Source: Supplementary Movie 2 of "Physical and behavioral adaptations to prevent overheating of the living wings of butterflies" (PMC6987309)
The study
The authors examine the structure of butterfly wings, how wings exchange heat with their surroundings, and how butterflies behave when their wings are heated.

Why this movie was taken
It is part of the basic description of wing anatomy. It shows forewing veins of adult Satyrium caryaevorus (hickory hairstreak). About 10 µl of saturated aqueous methylene blue, a dye widely used to stain nervous tissue, was injected into the thorax of an anaesthetised butterfly. The wing was removed 6 h later, after the dye had circulated with the hemolymph into the veins, and scales were removed from both sides. It was photographed under a light microscope; focus-stacked photography was used for the stained tissue. Blue or blue-green colour is taken to be dye. The wing is detached, so changes between frames probably reflect a change of view or focus, not live events; how the movie was assembled is not stated. Many frames are repeats. No clock or scale bar is visible in the first and last frames; sex and magnification are not given.

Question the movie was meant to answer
What does the dye mark in the forewing veins, and how is it distributed?

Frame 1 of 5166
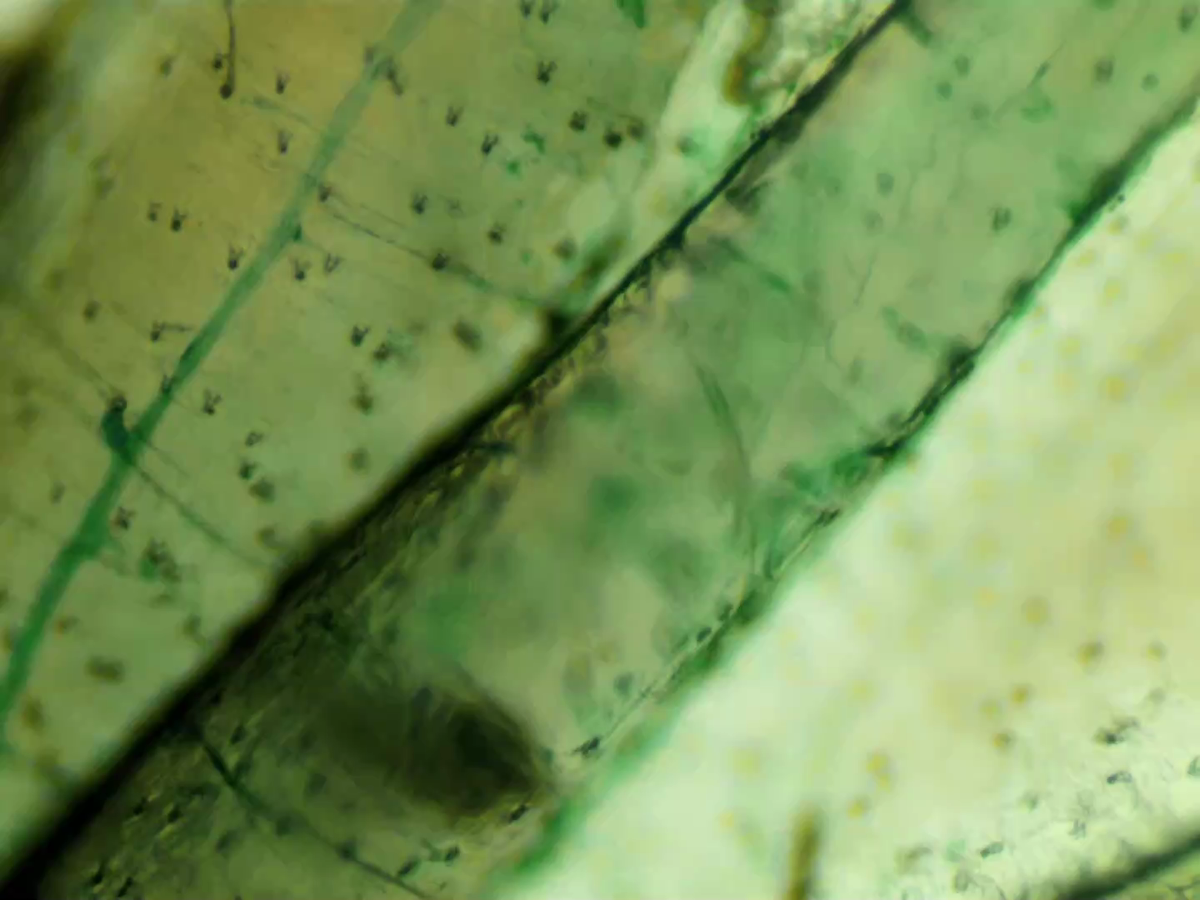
A butterfly forewing is two thin sheets of cuticle pressed together and held open by hollow veins. In adult insects generally, veins carry hemolymph, a trachea supplying air, and sensory nerves running to mechanoreceptors such as bristles and campaniform sensilla. Living cells in the wing therefore depend on the veins for supply. Methylene blue injected into the thorax travels with the hemolymph, enters living tissue and is often retained by neurons, so it can show both where circulation reached and which tissues took up dye.

The wing is now detached, and its pattern records what six hours of circulation left behind. The broad diagonal band with dark, thickened walls is a vein. It contains patchy dye, strongest along parts of its margins, and fine strands that could be nerve branches or tracheal tubes. Beside it, a slender dyed strand runs through a second broad, pigmented band that is probably the neighbouring vein, since a sliver of paler membrane separates the two; small dark sockets on its surface mark lost scales. Thin lines leave the strand toward that vein's wall, as nerve or tracheal branches would. The membrane on the other side of the first vein holds little evident dye, although much of it is out of focus. Dye reached this part of the wing, but diffuse staining alone cannot distinguish neurons from hemolymph, epidermis or stained cuticle.

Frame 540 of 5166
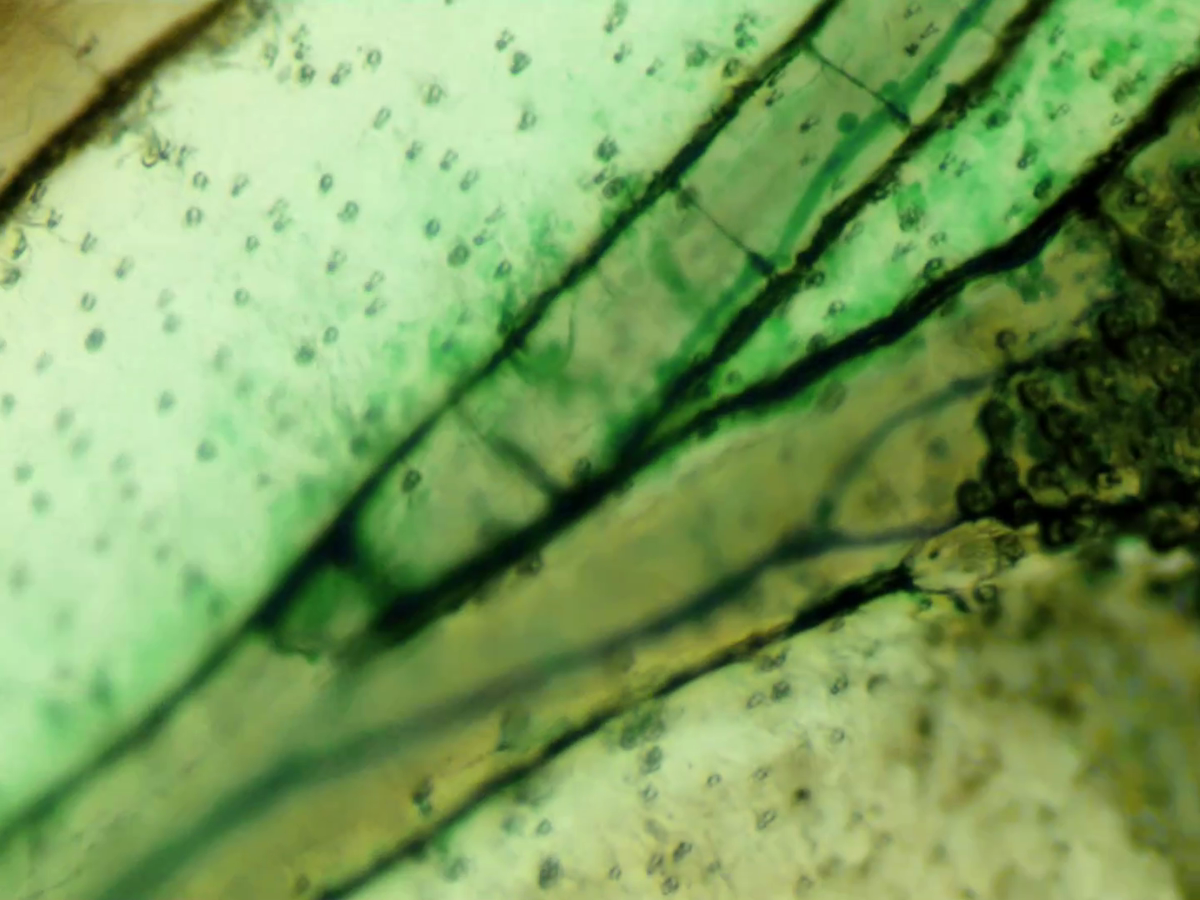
Dye now resolves a continuous cord inside the vein lumen, probably the sensory nerve: it takes up much more dye than the surrounding lumen, and fine branches leave it toward the vein walls, where wing sensory cells often sit. A trachea could follow the same course, so nerve identity rests on the dye's affinity rather than on cell bodies. The view seems to have moved to further stretches of vein, so the change is anatomy rather than a live response.

The vein then forks, and just before the fork the cord sends a thin branch toward the base of the smaller vein. That vein carries its own dyed cord close to one wall, while the main cord in the larger one splits toward a dense patch of dark, rounded structures. These may be scale sockets of a male scent pad, which hairstreaks in this genus can carry here, but sex is not given. Diffuse dye in membrane beside the fork suggests hemolymph-borne dye reached tissue outside the veins.

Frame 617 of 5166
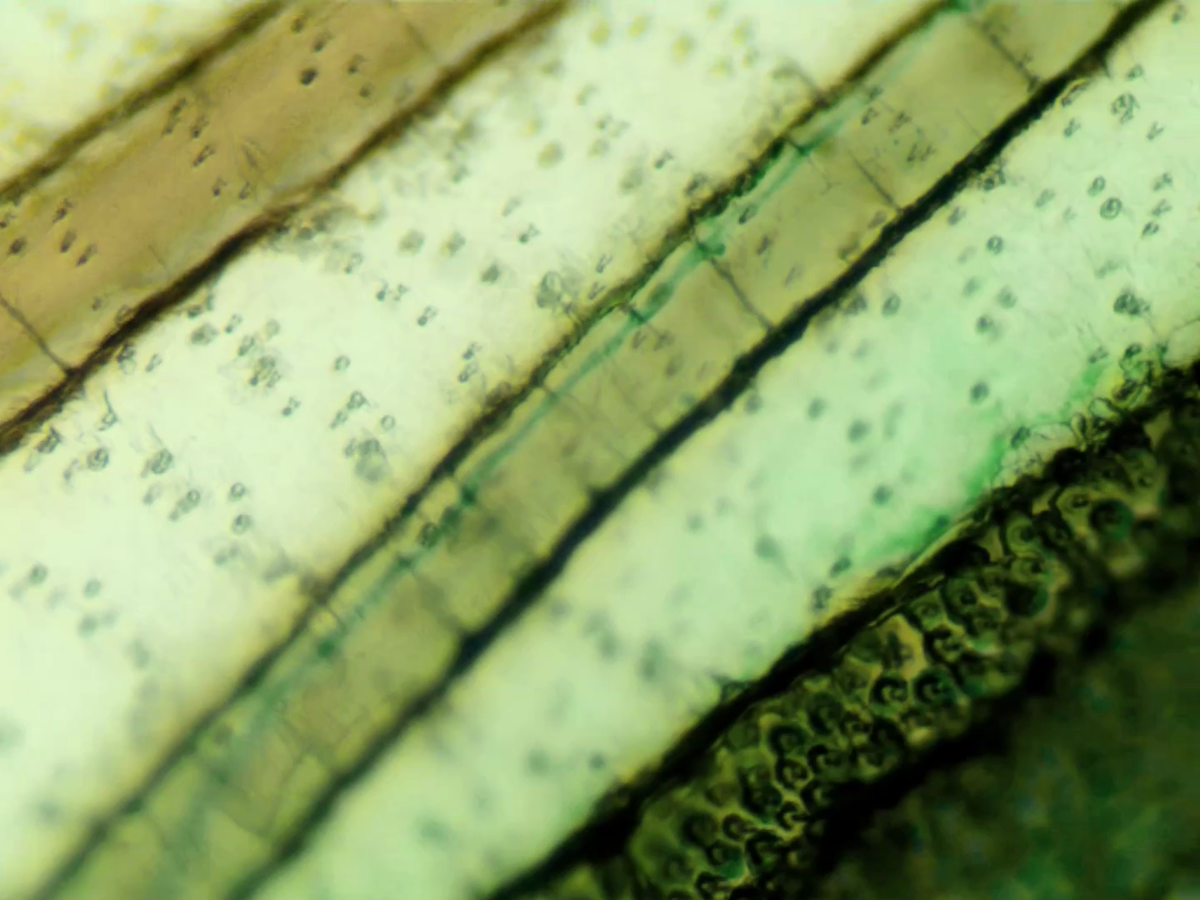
The dyed cord, probably a nerve, continues along the branch vein away from the fork. It crosses the lumen from the wall facing the socket patch to the opposite wall, then becomes thinner and paler. Tapering would fit axons leaving for sensory cells, but weaker dye delivery farther from the fork or a shift in focus could also contribute. Denser spots dot the cord, several of them where it passes a cross-line of the vein, so they are more likely points of contact or overlap with a fold than cell bodies.

These fine cross-lines span the vein at intervals and also occur in the neighbouring vein, which shows no obvious dye. They are straight and transverse, and most look like cuticular folds or ridges, unlike the dyed, curving twigs that leave the cord nearer the wing base. The neighbouring vein may have received little dye or retained little.

Membrane staining is heavy near the fork, fades, then reappears beside the patch. The patch's large, crowded, ring-shaped sockets strengthen the scent-pad reading; the nearby dye suggests hemolymph reached its border, but does not show flow into it. The view travels along fixed anatomy.

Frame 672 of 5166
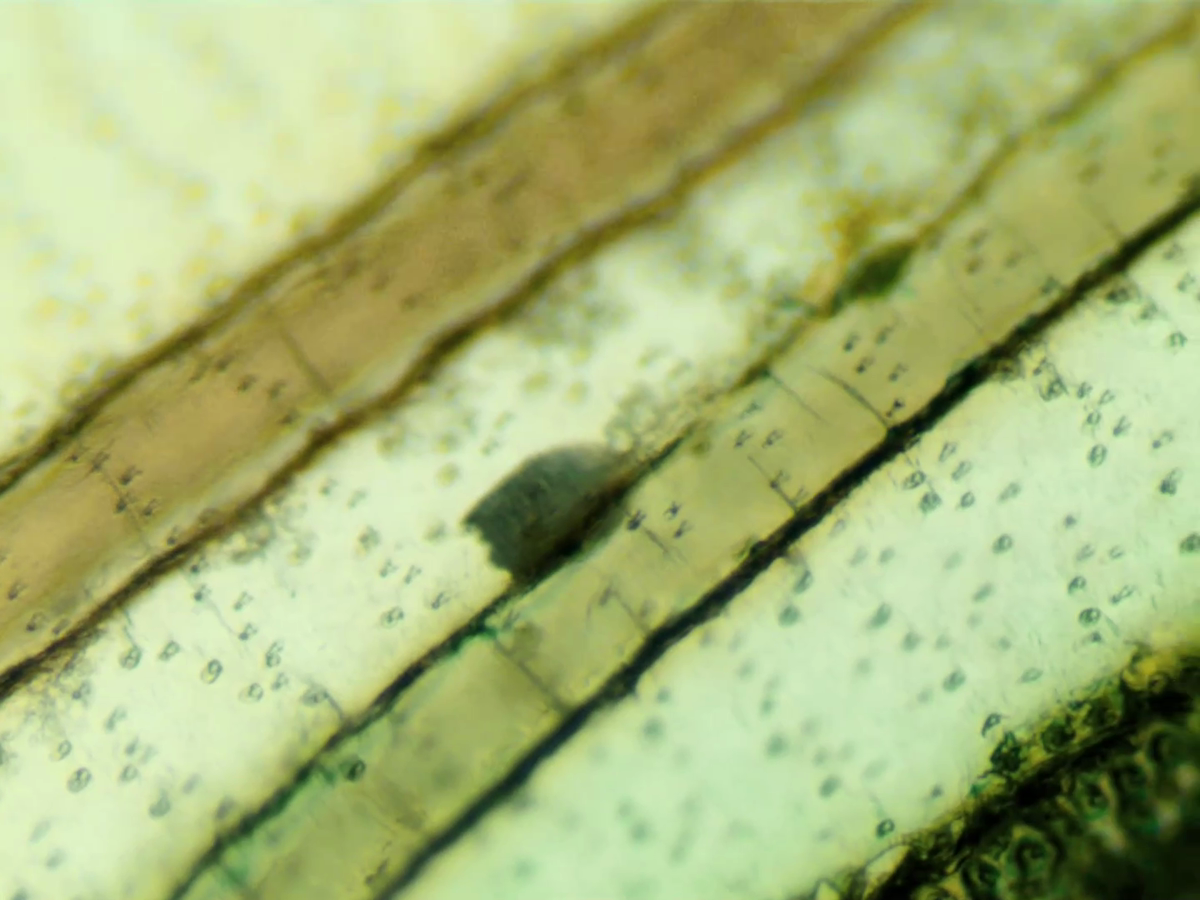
The probable nerve fades from view here. It runs ever closer to one wall of the branch vein as a faint line with a few denser spots, the last strong one beside the leftover scale attached at that wall. Beyond it, the lumen shows cross-lines and sockets but no evident cord. Those lines stay fairly sharp, but they lie at the vein's surface, so a deeper or wall-hugging nerve could still be missed. The axons may thin out below visibility, or dye may not have reached or been retained here. Absence of stain therefore does not mean absence of nerve.

Membrane dye fades too as the view moves along the probable scent pad, so heavy staining was local to one stretch of its border. The neighbouring vein still shows no obvious dye, consistent with uneven delivery or uptake.

The remaining scale shows what the empty sockets held: a flat, toothed cuticular blade. The dark body farther along is unidentified.

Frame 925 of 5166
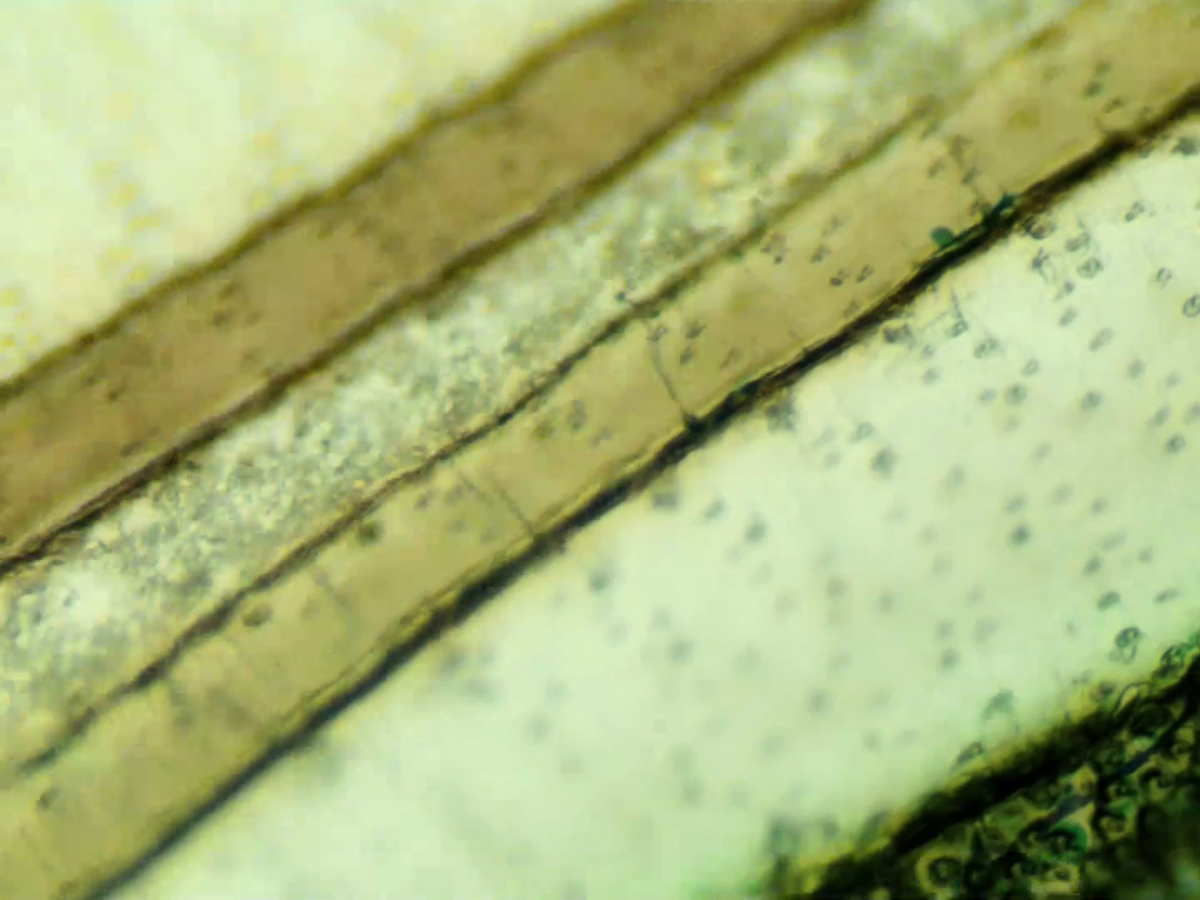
Dye reached the branch vein beyond the point where the probable nerve faded. Small, strongly dyed spots sit against the wall facing the probable scent pad, beside a cross-line. They reappear in the same place when the view moves outward and comes back, so they are fixed anatomy. An isolated dyed point also lies in the lumen farther out.

No continuous cord joins these spots. They could be sensory cells or short pieces of nerve whose connecting axons are too thin or too pale to see; dye trapped in sockets or folds would look similar. Their position at a vein wall fits sensilla, but no dome or bristle is resolved.

The scent pad now shows a dark, dye-like streak among its ring-shaped sockets, so some dye probably entered the pad itself, though the route is not visible. The neighbouring vein and the granular membrane between the two veins remain without obvious dye.

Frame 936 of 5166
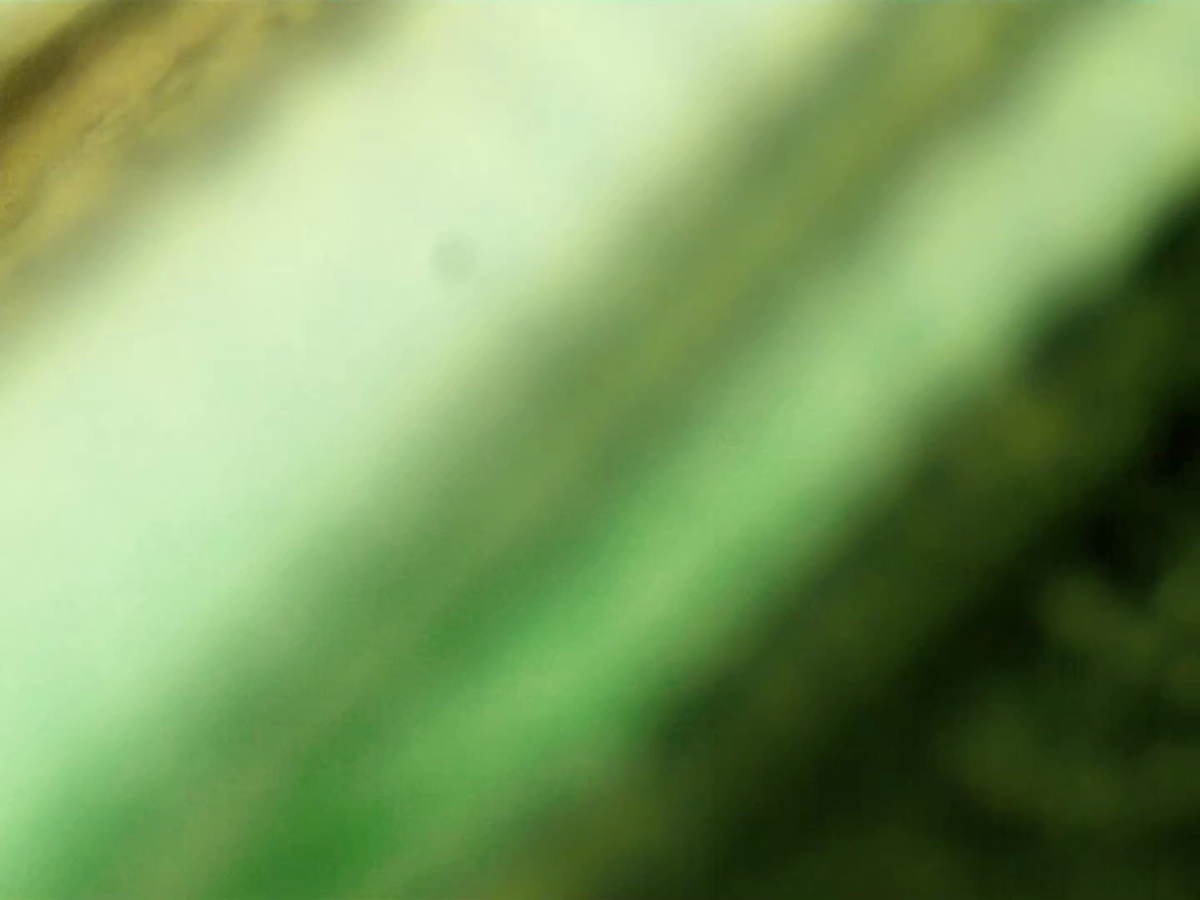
No tissue response occurs here: the detached wing is fixed anatomy, and the view has jumped to a stretch that is out of focus throughout. The neighbouring vein at one corner keeps the clearest outline only because its pigmented wall is dark, so the blur says little about how deep each structure lies.

Diffuse dye now appears along a blurred vein-like band and in the paler strip between it and a dark area that may be the scent pad. It is strongest toward one end and fades along the band, while the broad membrane on the other side holds much less. This order of neighbouring vein, branch vein, dyed strip and dark area matches the stretch just beyond the fork, so the view has probably returned there, but no fork or cord is resolved to confirm that. With this blur, dye inside the vein cannot be separated from dye in membrane above or below it, so the frame neither strengthens nor weakens the nerve reading.

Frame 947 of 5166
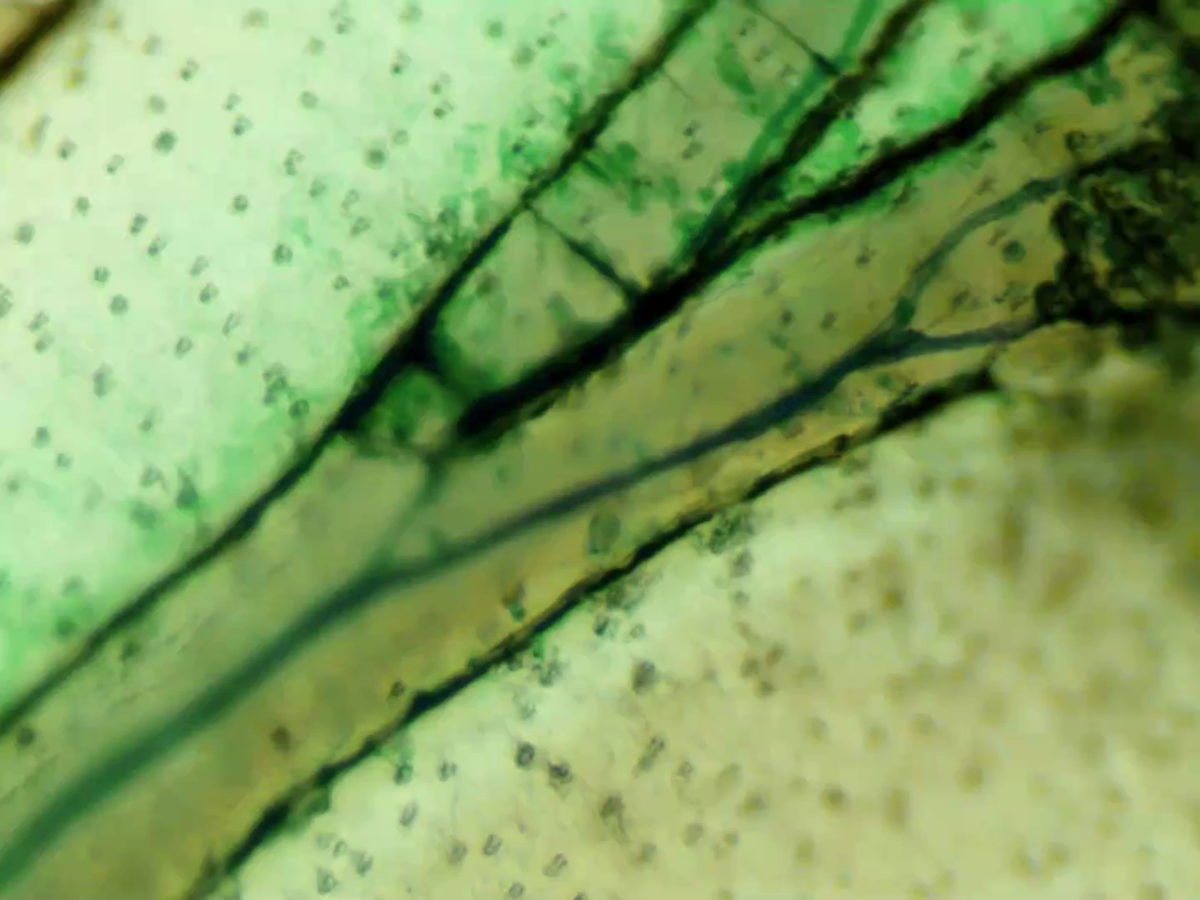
The dyed cord, probably the sensory nerve, divides at this fork, which is now sharp. A thick cord runs along the parent vein and sends a thin, paler branch toward the base of the smaller vein. Farther along that vein a cord follows one wall; the two probably join, but the dark wall hides the link. The main cord continues and splits again, both daughters reaching the border of the probable scent pad. Cords thinning at successive forks fit axon bundles parting toward different targets, although a trachea branches similarly.

Dark bars cross the smaller vein near its base, yet dye lies on both sides, so they did not exclude dye, unless it entered from the membrane. Diffuse dye is heavy around this vein and in the membrane beside it, but sparse across the parent vein. The diffuse dye blurred at frame 936 probably belonged to this fork region. The view and focus changed; the tissue did not.

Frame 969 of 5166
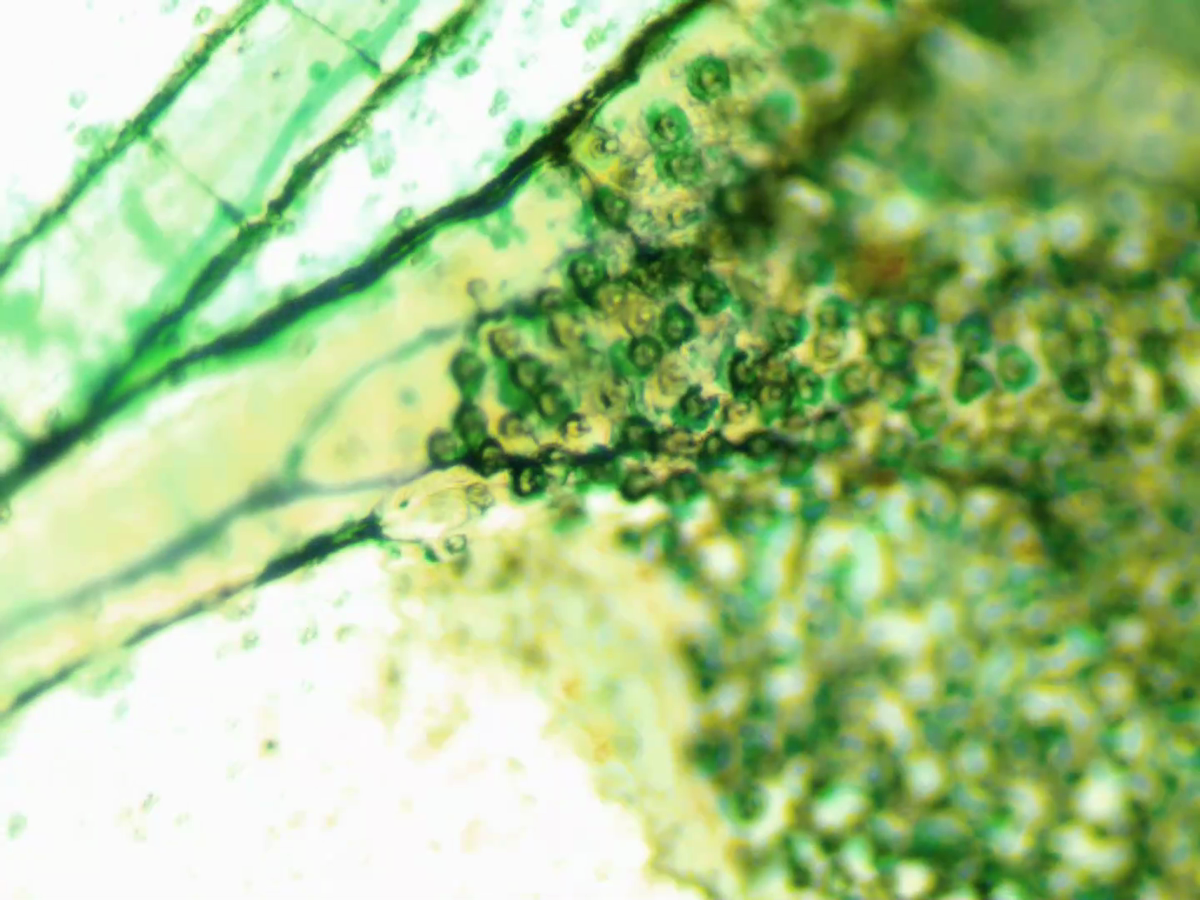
The scent pad, as it probably is, seems to have taken up dye through much of its exposed tissue, not only along the streak I noted at frame 925. As the view reaches the pad and the exposure rises, blue-green rims and patches appear around and between its large ring-shaped sockets. These could be living scale-forming or secretory cells supplied by hemolymph, though stained cuticle or dye trapped in sockets would look similar.

The pad also lies directly in line with the parent vein: its sockets begin between the vein's two walls, so hemolymph could have supplied it from this lumen. Both daughter cords, probably nerves, reach that edge, one entering among the sockets and the other meeting the row along the far wall. Nerve supply to the pad is plausible, but no endings are resolved.

The paler cord and membrane reflect brighter exposure, not dye loss. Colour in the blurred mosaic beyond is unreliable as evidence of dye.

